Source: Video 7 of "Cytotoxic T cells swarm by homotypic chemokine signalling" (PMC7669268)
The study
The authors examine how cytotoxic T lymphocytes (CTLs) move around tumour masses and which chemokine signals and receptors affect this, using 3D collagen cultures, simulations and mice.

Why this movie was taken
It examines CTLs inside living tumour tissue when the chemokine CCL3 is delivered locally. Anaesthetised Rag-/- mice carried subcutaneous EL4 lymphoma tumours, surgically exposed for confocal imaging. Wild-type OT1 CTLs (green) and OT1 CTLs lacking the chemokine receptor CCR5 (magenta), dye-labelled and mixed 1:1, had been transferred intravenously 48 h before imaging. A sub-microlitre volume of shear-thinning hydrogel containing recombinant CCL3 and fluorescent 10 kDa dextran (white, marks the injected material) was injected by needle. Sections appear in sequence: "Injection Process" (2D time-lapse), injection site (2D image immediately afterwards) and "Post Injection" (3D, about 5.6 h). Fields of view differ between sections. The printed clock appears to be h:min:s and may restart between sections; frame interval not stated. Scale bars 200 µm.

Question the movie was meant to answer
How are the two CTL populations distributed around the injection site over time, and do they differ?

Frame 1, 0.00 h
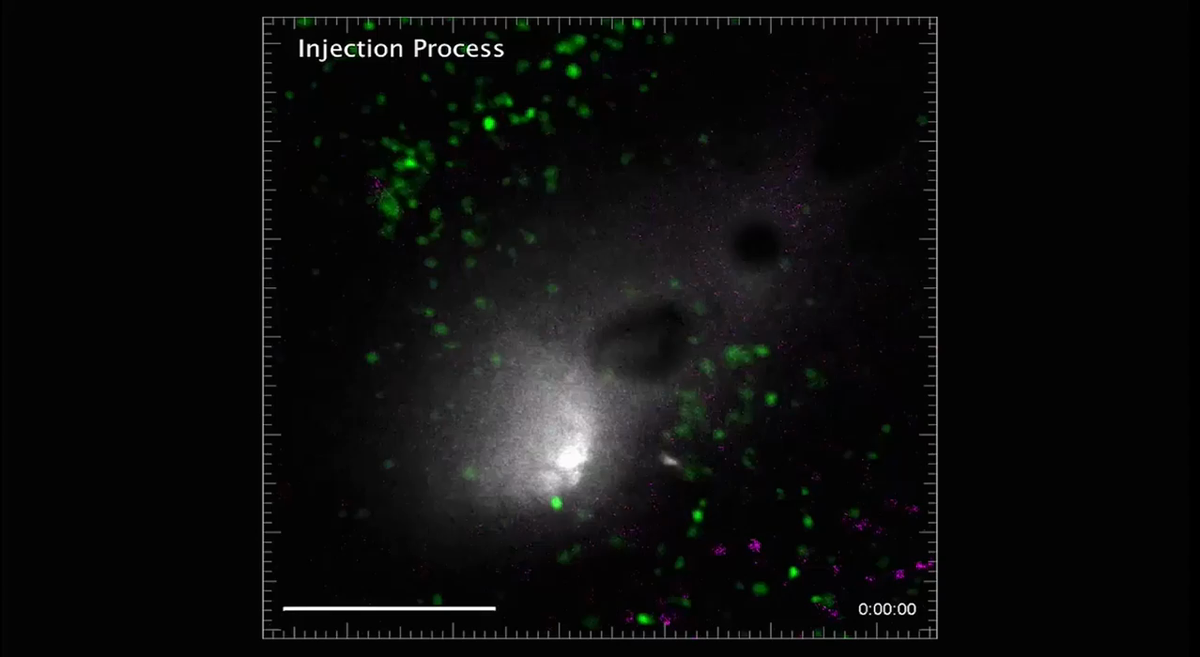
Transferred cytotoxic T cells (CTLs) have already entered this EL4 tumour, in a Rag-/- host that makes no T or B cells of its own. In other work, CTLs that recognise a target secrete CCL3 and CCL4, and CCR5 on neighbouring CTLs senses these chemokines, biasing their crawling toward the source so that killers recruit more killers. The gel imitates such a source. Wild-type and CCR5-deficient OT1 cells share the same tissue, so a difference in their accumulation would point to CCR5, although CCL3 can also act through CCR1.

The system is at its starting point, with CTLs unevenly spread before any recruitment could have occurred. Wild-type cells form loose groups on opposite sides of the deposit, while the fewer detectable CCR5-deficient cells lie mostly in one area beyond it. Despite the 1:1 transfer, the populations therefore start unequal in this plane, perhaps through differences in entry, survival or dye detection; the fine speckle in the knockout channel is probably noise. Dextran already forms a dense core with a diffuse halo, so gel is present at clock zero. CCL3 may spread differently, because chemokines bind matrix sugars. The dark, rounded, cell-free spaces could be vessels, fat cells or bubbles.

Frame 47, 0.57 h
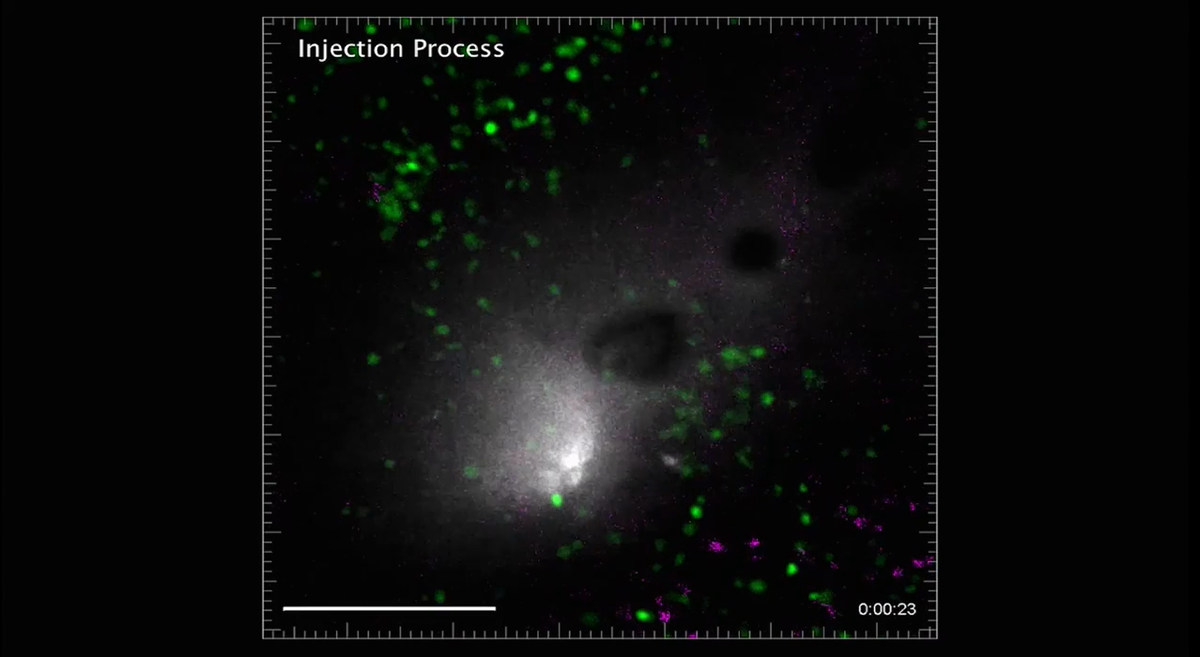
The tumour tissue briefly moves as a whole, and the CTLs are carried with it. The printed clock has advanced only 23 s, and nearly all of the movement falls in its last few seconds. Wild-type cells on opposite sides of the deposit, nearby CCR5-deficient cells and the dark spaces shift by up to about 5 µm, mostly inward toward the deposit. T cells usually crawl at about 10 µm/min or less, so this step is too fast for crawling, and non-cellular spaces cannot chemotax. The tissue is probably relaxing after needle movement or injection pressure; horizontal streaks across the core just beforehand fit a mechanical disturbance.

The deposit does not visibly expand. Its dense dextran core dims as the tissue shifts, perhaps because gel redistributes or the imaged plane changes. No recruitment by either genotype is evident, and the interval is too short to judge CCR5's role.

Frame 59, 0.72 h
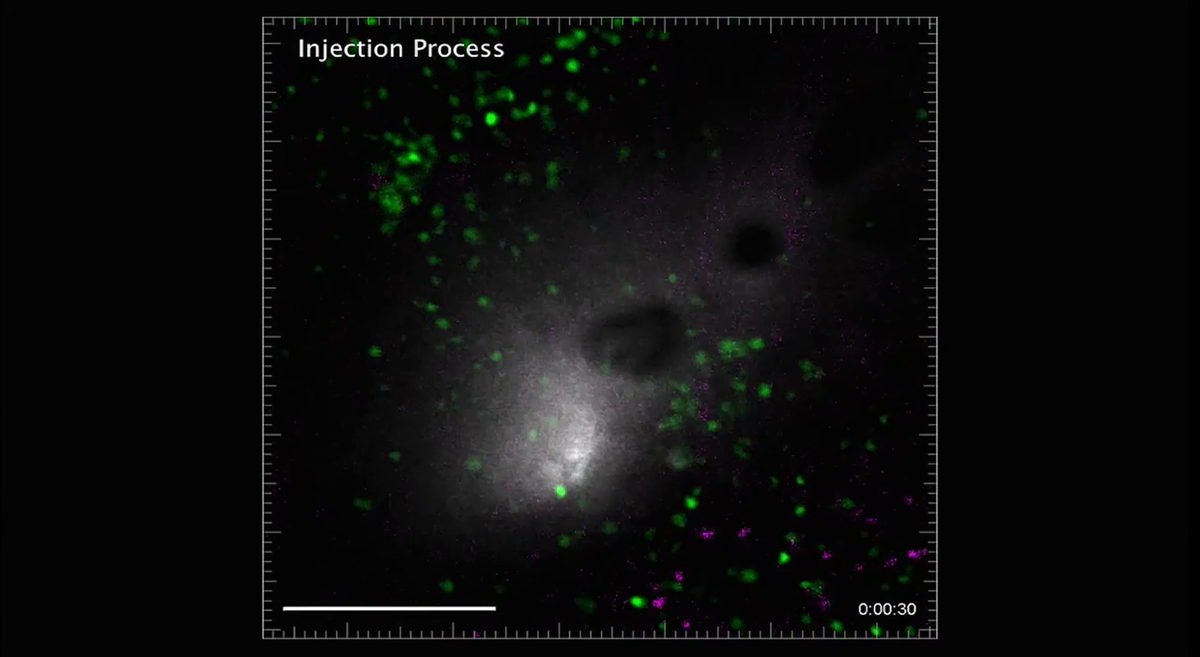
The tumour tissue keeps shifting and drawing in around the deposit, still carrying its CTLs passively. By the clock only 7 s pass, in two steps of 3-4 s. Cells and the dark spaces share a drift in one direction. Added to it, in the tissue flanking and below the core, cells on either side converge sideways toward the deposit. Wild-type and neighbouring CCR5-deficient cells move together, by up to about 14 µm, or more than 100 µm/min, far beyond T cell crawling. The tissue is probably recoiling elastically as needle or injection pressure eases, although movement of the animal could add to the drift.

In the second step, a few faint wild-type cells appear within the dextran halo and the separate dextran fleck fades. Tissue moving through the focal plane explains this better than arrival from the side, and may also explain the further dimming of the core. These cells are therefore not evidence of recruitment, and CCR5's role remains untested.

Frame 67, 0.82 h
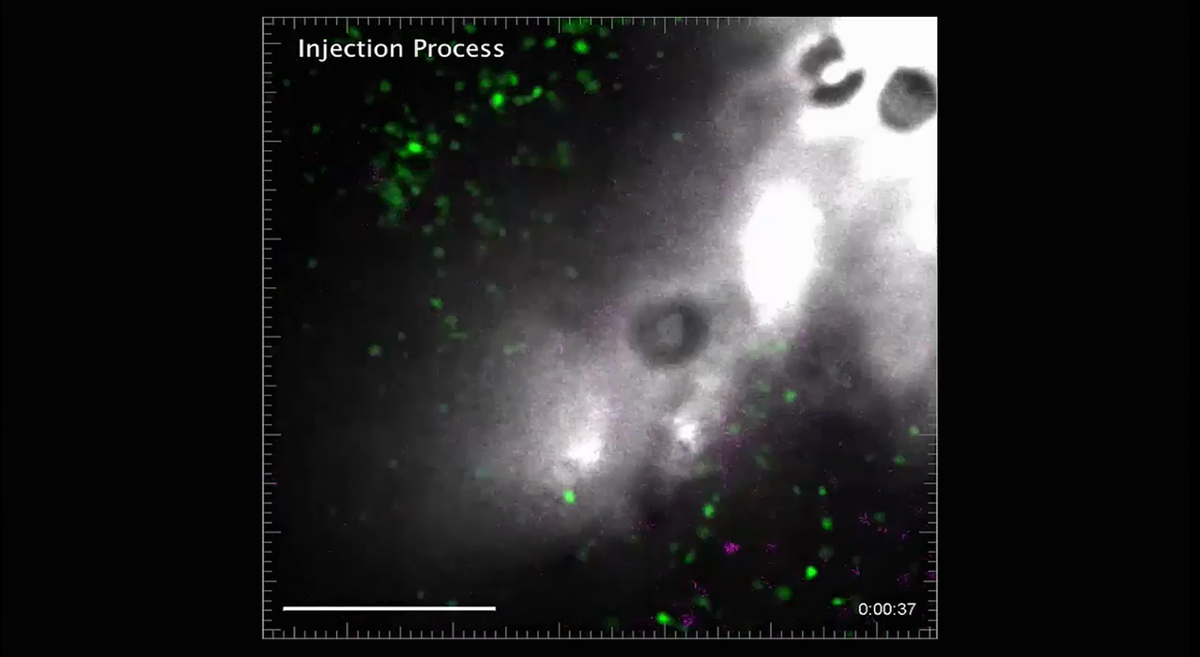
The tumour now receives the main bolus of gel, driven in by pressure. The clock advances only 7 s, and most of the new dextran appears in the last 4 s, flooding the side of the tissue away from the first deposit and connecting with it through a hazy band. Diffusion of 10 kDa dextran would cover only tens of micrometres in this time, so bulk flow along paths of low resistance probably carried it hundreds. A bright, sharp-edged pocket lies where a dark space was, perhaps because gel filled or displaced it.

The tissue is pushed apart: wild-type cells on one side shift outward by about 18 µm, and both genotypes on the other by up to about 30 µm, far too fast for crawling. Wild-type cells near the new gel fade, probably through glare or a changed focal plane rather than death.

The earlier inward shifts therefore preceded this main injection, making needle movement likelier than post-injection recoil. CCR5-dependent recruitment remains untested.

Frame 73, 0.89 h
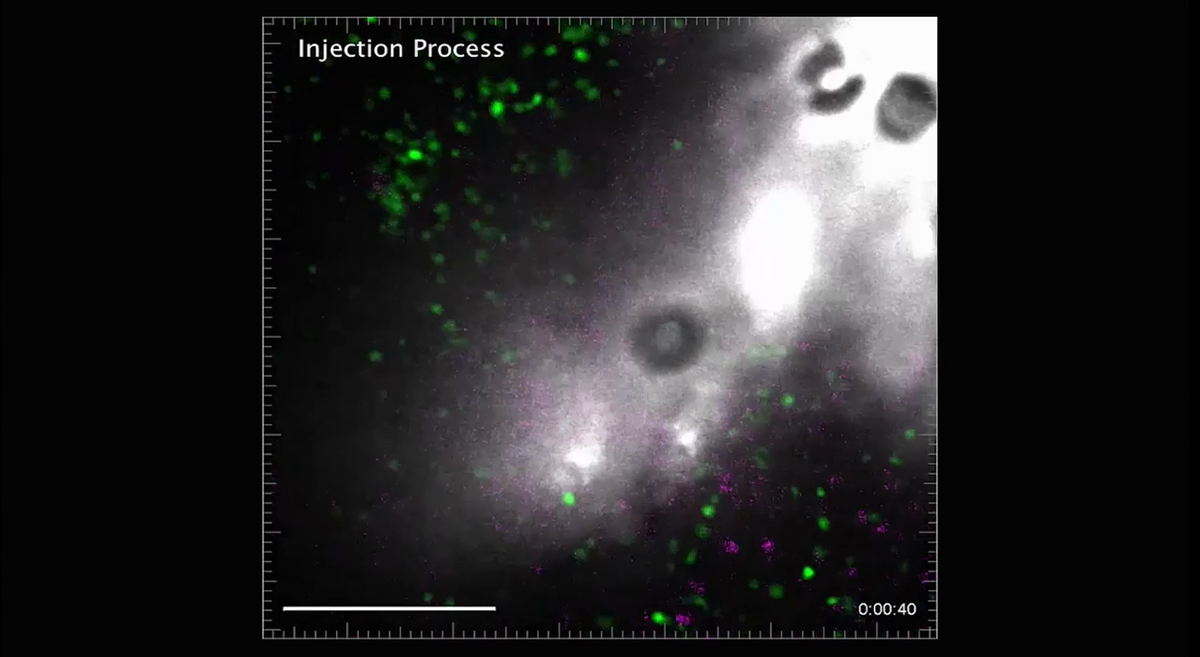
The tumour now partly springs back after the bolus, over 3 s of clock time and in a single step. Wild-type CTLs on the side that had been pushed outward return about 7 µm toward the gel, and the gel-filled pocket and dark spaces move with them by up to about 9 µm. Across the deposit, both genotypes barely move along that direction and shift only 2-5 µm sideways, so the tissue shortens rather than simply drifting. At more than 100 µm/min for the larger shifts, this is passive motion, probably elastic recoil as injection pressure eases.

The dextran front does not advance, and its brightest region retreats slightly at its margin, consistent with flow having paused.

More CCR5-deficient cells become detectable beyond the deposit, but some were faintly present already and background speckle rises too. A changed focal plane or noisier detection explains this better than arrival, so neither population has yet shown recruitment.

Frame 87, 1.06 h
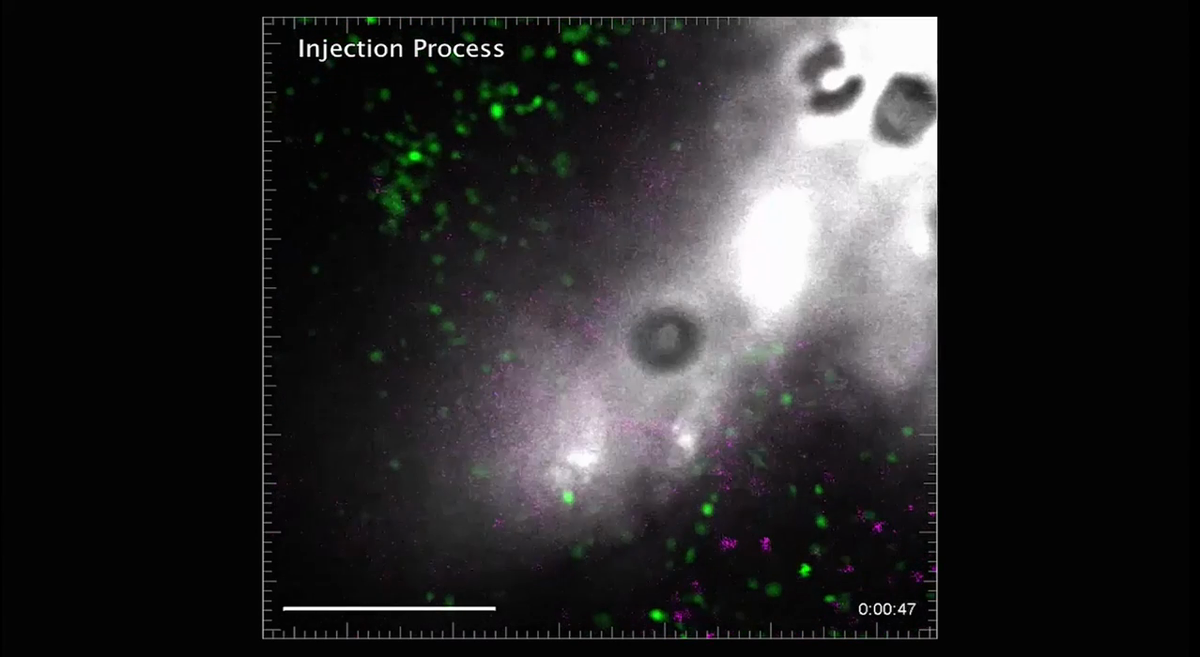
The tumour tissue has nearly settled, with only a small residual recoil toward the gel. Over 7 s of clock time, wild-type and CCR5-deficient CTLs on the far side of the deposit shift together by about 2-4 µm back toward it, mostly in the last 3 s. The gel-filled pocket and dark spaces move similarly, and part of another dark space enters from the edge. Wild-type cells on the opposite side move less, by roughly 2 µm or under. The shared movement of cells and non-cellular spaces again indicates passive tissue motion, probably slow viscoelastic relaxation after the rapid spring-back.

The main dextran front still does not advance clearly. Its haze brightens slightly beside the pocket, which could reflect slow seepage into the matrix, while the fleck near the first deposit dims, perhaps through a focal shift.

Neither genotype gains cells around the gel. Seconds are too short for chemotaxis, so this arrangement is effectively the baseline against which later CCL3-driven recruitment must be judged.

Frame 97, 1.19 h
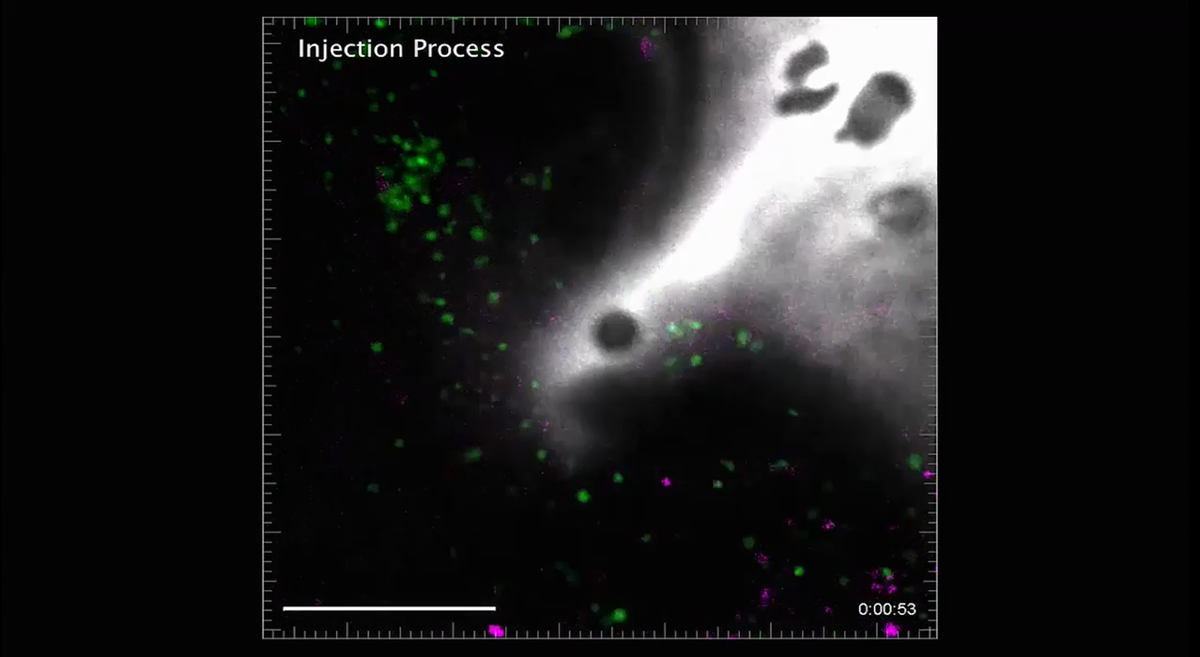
The tumour is violently displaced again, probably as the needle is withdrawn or gel pressure is released, so the settling at 1.06 h was only a pause. Within the first 3 s, a dark rounded body near the first deposit moves about 50 µm and the dextran narrows into a bright tongue around it. CTLs of both genotypes on the tongue's far side smear along a shared diagonal, then look round again 3 s later, so they were carried during the scan rather than polarising. The distant wild-type cluster barely shifts, so the tissue deforms locally.

Over the next 3 s, cell-free dark zones with curved edges open on both sides of the tongue, erasing gel haze and many CTLs. Tissue leaving the focal plane, or fluid or air blocking the view, is likelier than cell death. Wild-type cells beside the tongue were probably displaced or exposed, not recruited.

My earlier baseline no longer holds; recruitment should be judged from the post-injection view.

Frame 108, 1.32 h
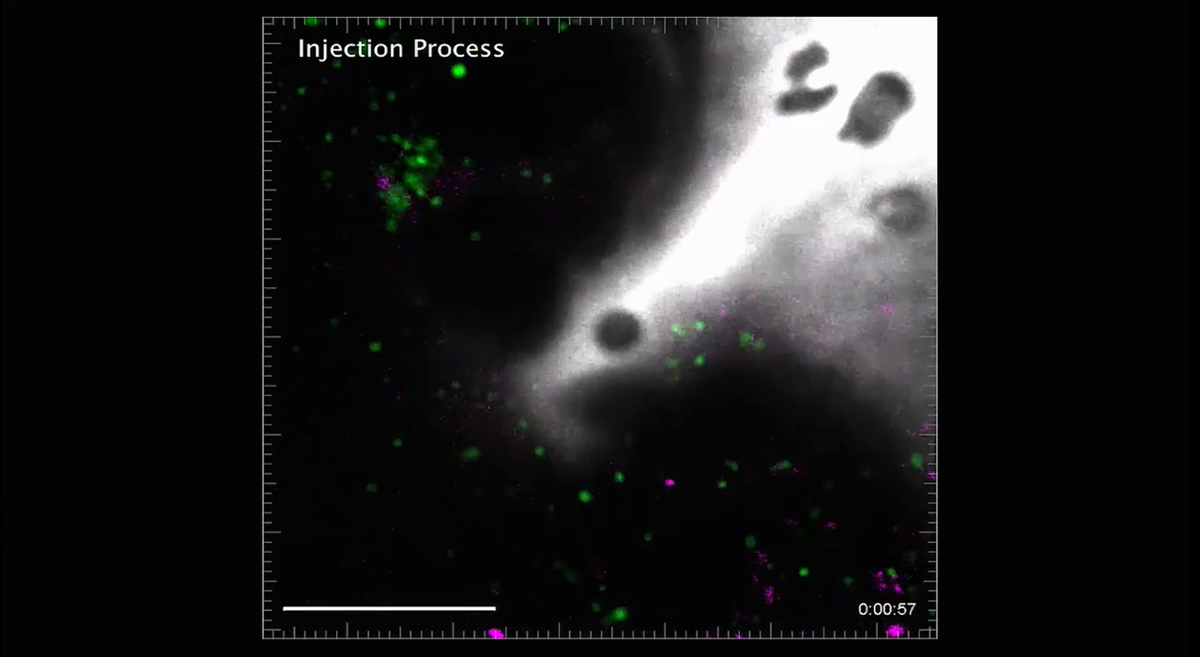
The tumour is still deforming locally around the injected gel, and the cell-free zone from 1.19 h now spreads across the tissue between the dextran tongue and the distant wild-type cluster. In a single 4 s step, a dozen or so wild-type CTLs vanish there and the haze beside the rounded body is cut back to a curved edge. The body and the cluster's core move only about 1-2 µm, while both genotypes on the far side shift together by roughly 3-5 µm.

CTLs could not crawl away or all die this fast. Tissue probably lifted out of the focal plane, or fluid or air spread over it. A bright, round wild-type cell appears at the dark zone's margin, perhaps brought into focus or washed loose. Some CCR5-deficient signal also brightens beside the cluster, probably through the same focal shift.

Neither genotype shows recruitment; the losses fall mainly on wild-type cells because they occupied this region, so local counts now misrepresent CCR5's effect.

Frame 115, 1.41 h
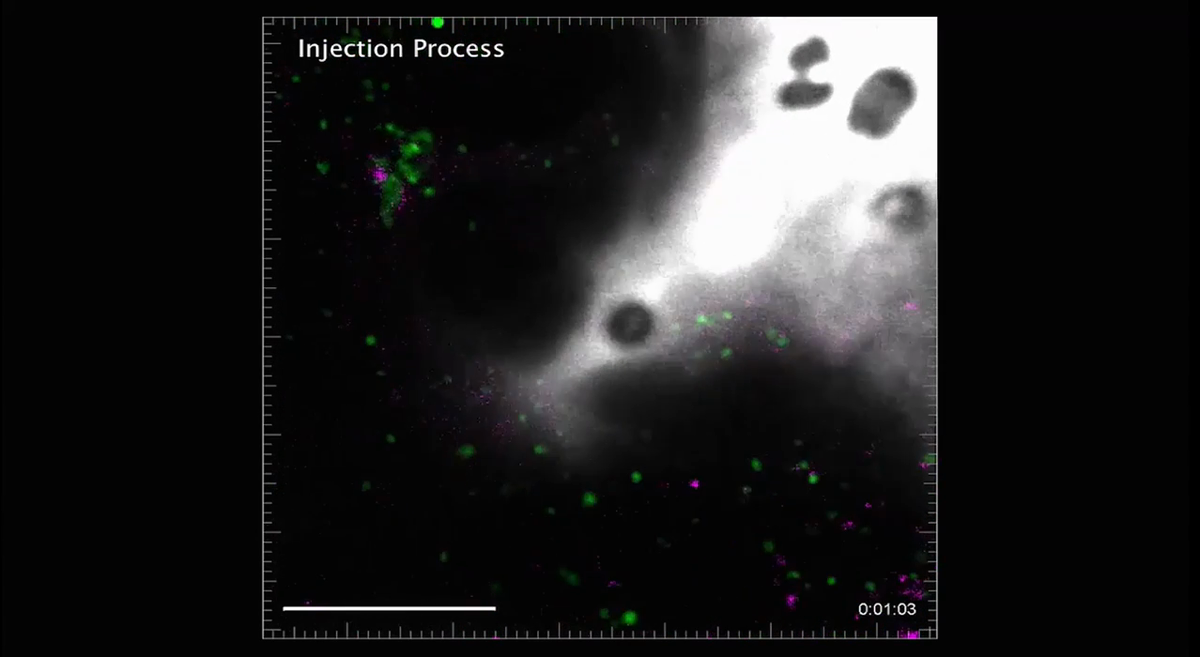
The tumour is being sheared and stretched around the gel, and CTLs of both genotypes are still passengers. Over 6 s of clock time, cells on the tongue's far side shift towards the distant wild-type cluster in the first 3 s, then reverse by up to about 30 µm, a to-and-fro that fits needle or animal movement rather than chemotaxis. The rounded body and the wild-type cells beside it end up about 14 and 20-30 µm further from the cluster, which itself drifts about 14 µm the opposite way. Brief streaks in the CCR5-deficient channel probably mark cells moving during the scan.

The saturated dextran tip retreats from the rounded body, mostly in the first step, and broadens, perhaps as gel redistributes or the focal plane changes.

The bright wild-type cell at the dark zone's margin travels about 50 µm, outrunning the cluster. This favours a cell washed loose in fluid, and makes fluid in the dark zones more plausible. CCR5 dependence remains untested.

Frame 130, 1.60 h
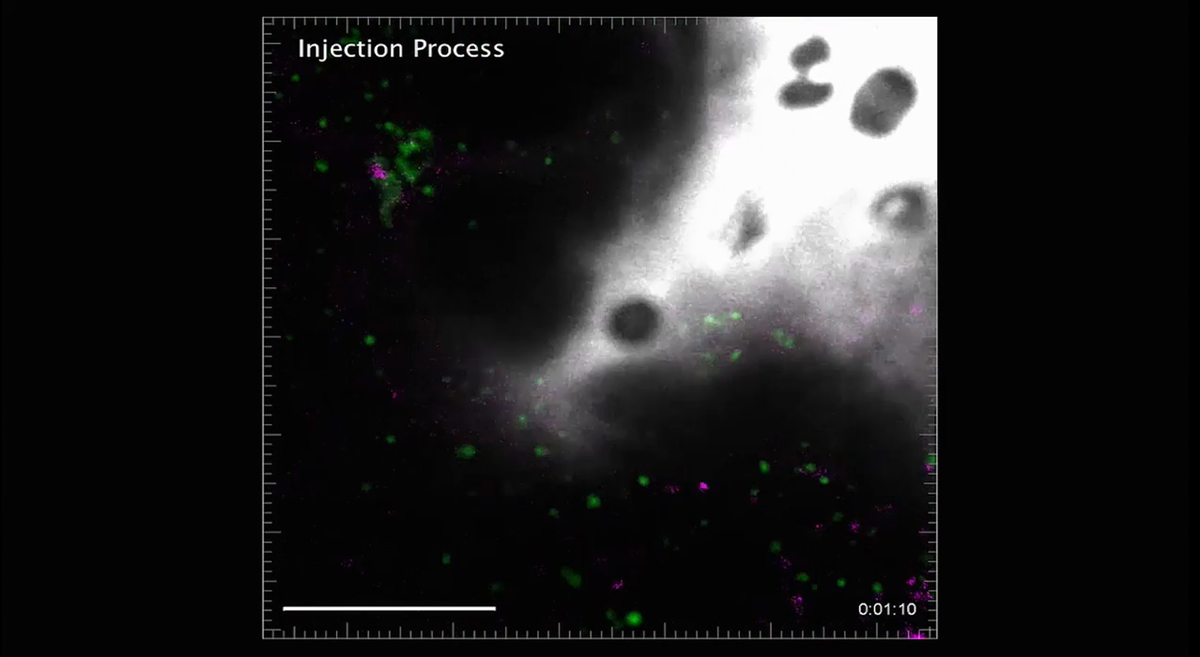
The tumour is still relaxing around the gel, more slowly and with a gradient of strain rather than a uniform drift. Over 7 s of clock time, wild-type and CCR5-deficient CTLs on the tongue's far side move together by about 5-9 µm, split over both steps, away from the distant wild-type cluster. The rounded body moves about 5 µm the same way, while the cluster, nearby far-side cells and the dark spaces within the gel hardly move. This is still several times faster than crawling and shared by both genotypes, so the tissue is probably creeping viscoelastically.

An irregular dark gap, roughly 30 by 55 µm, opens inside the saturated dextran in the last step. A tissue fragment, bubble or fold has probably entered the focal plane or displaced gel; it is too large for one T cell.

The bright wild-type cell that had outrun the cluster was already touching the edge of the field, so its loss in the first step probably means it was carried out of view, and says nothing about its fate. Neither population shows recruitment.

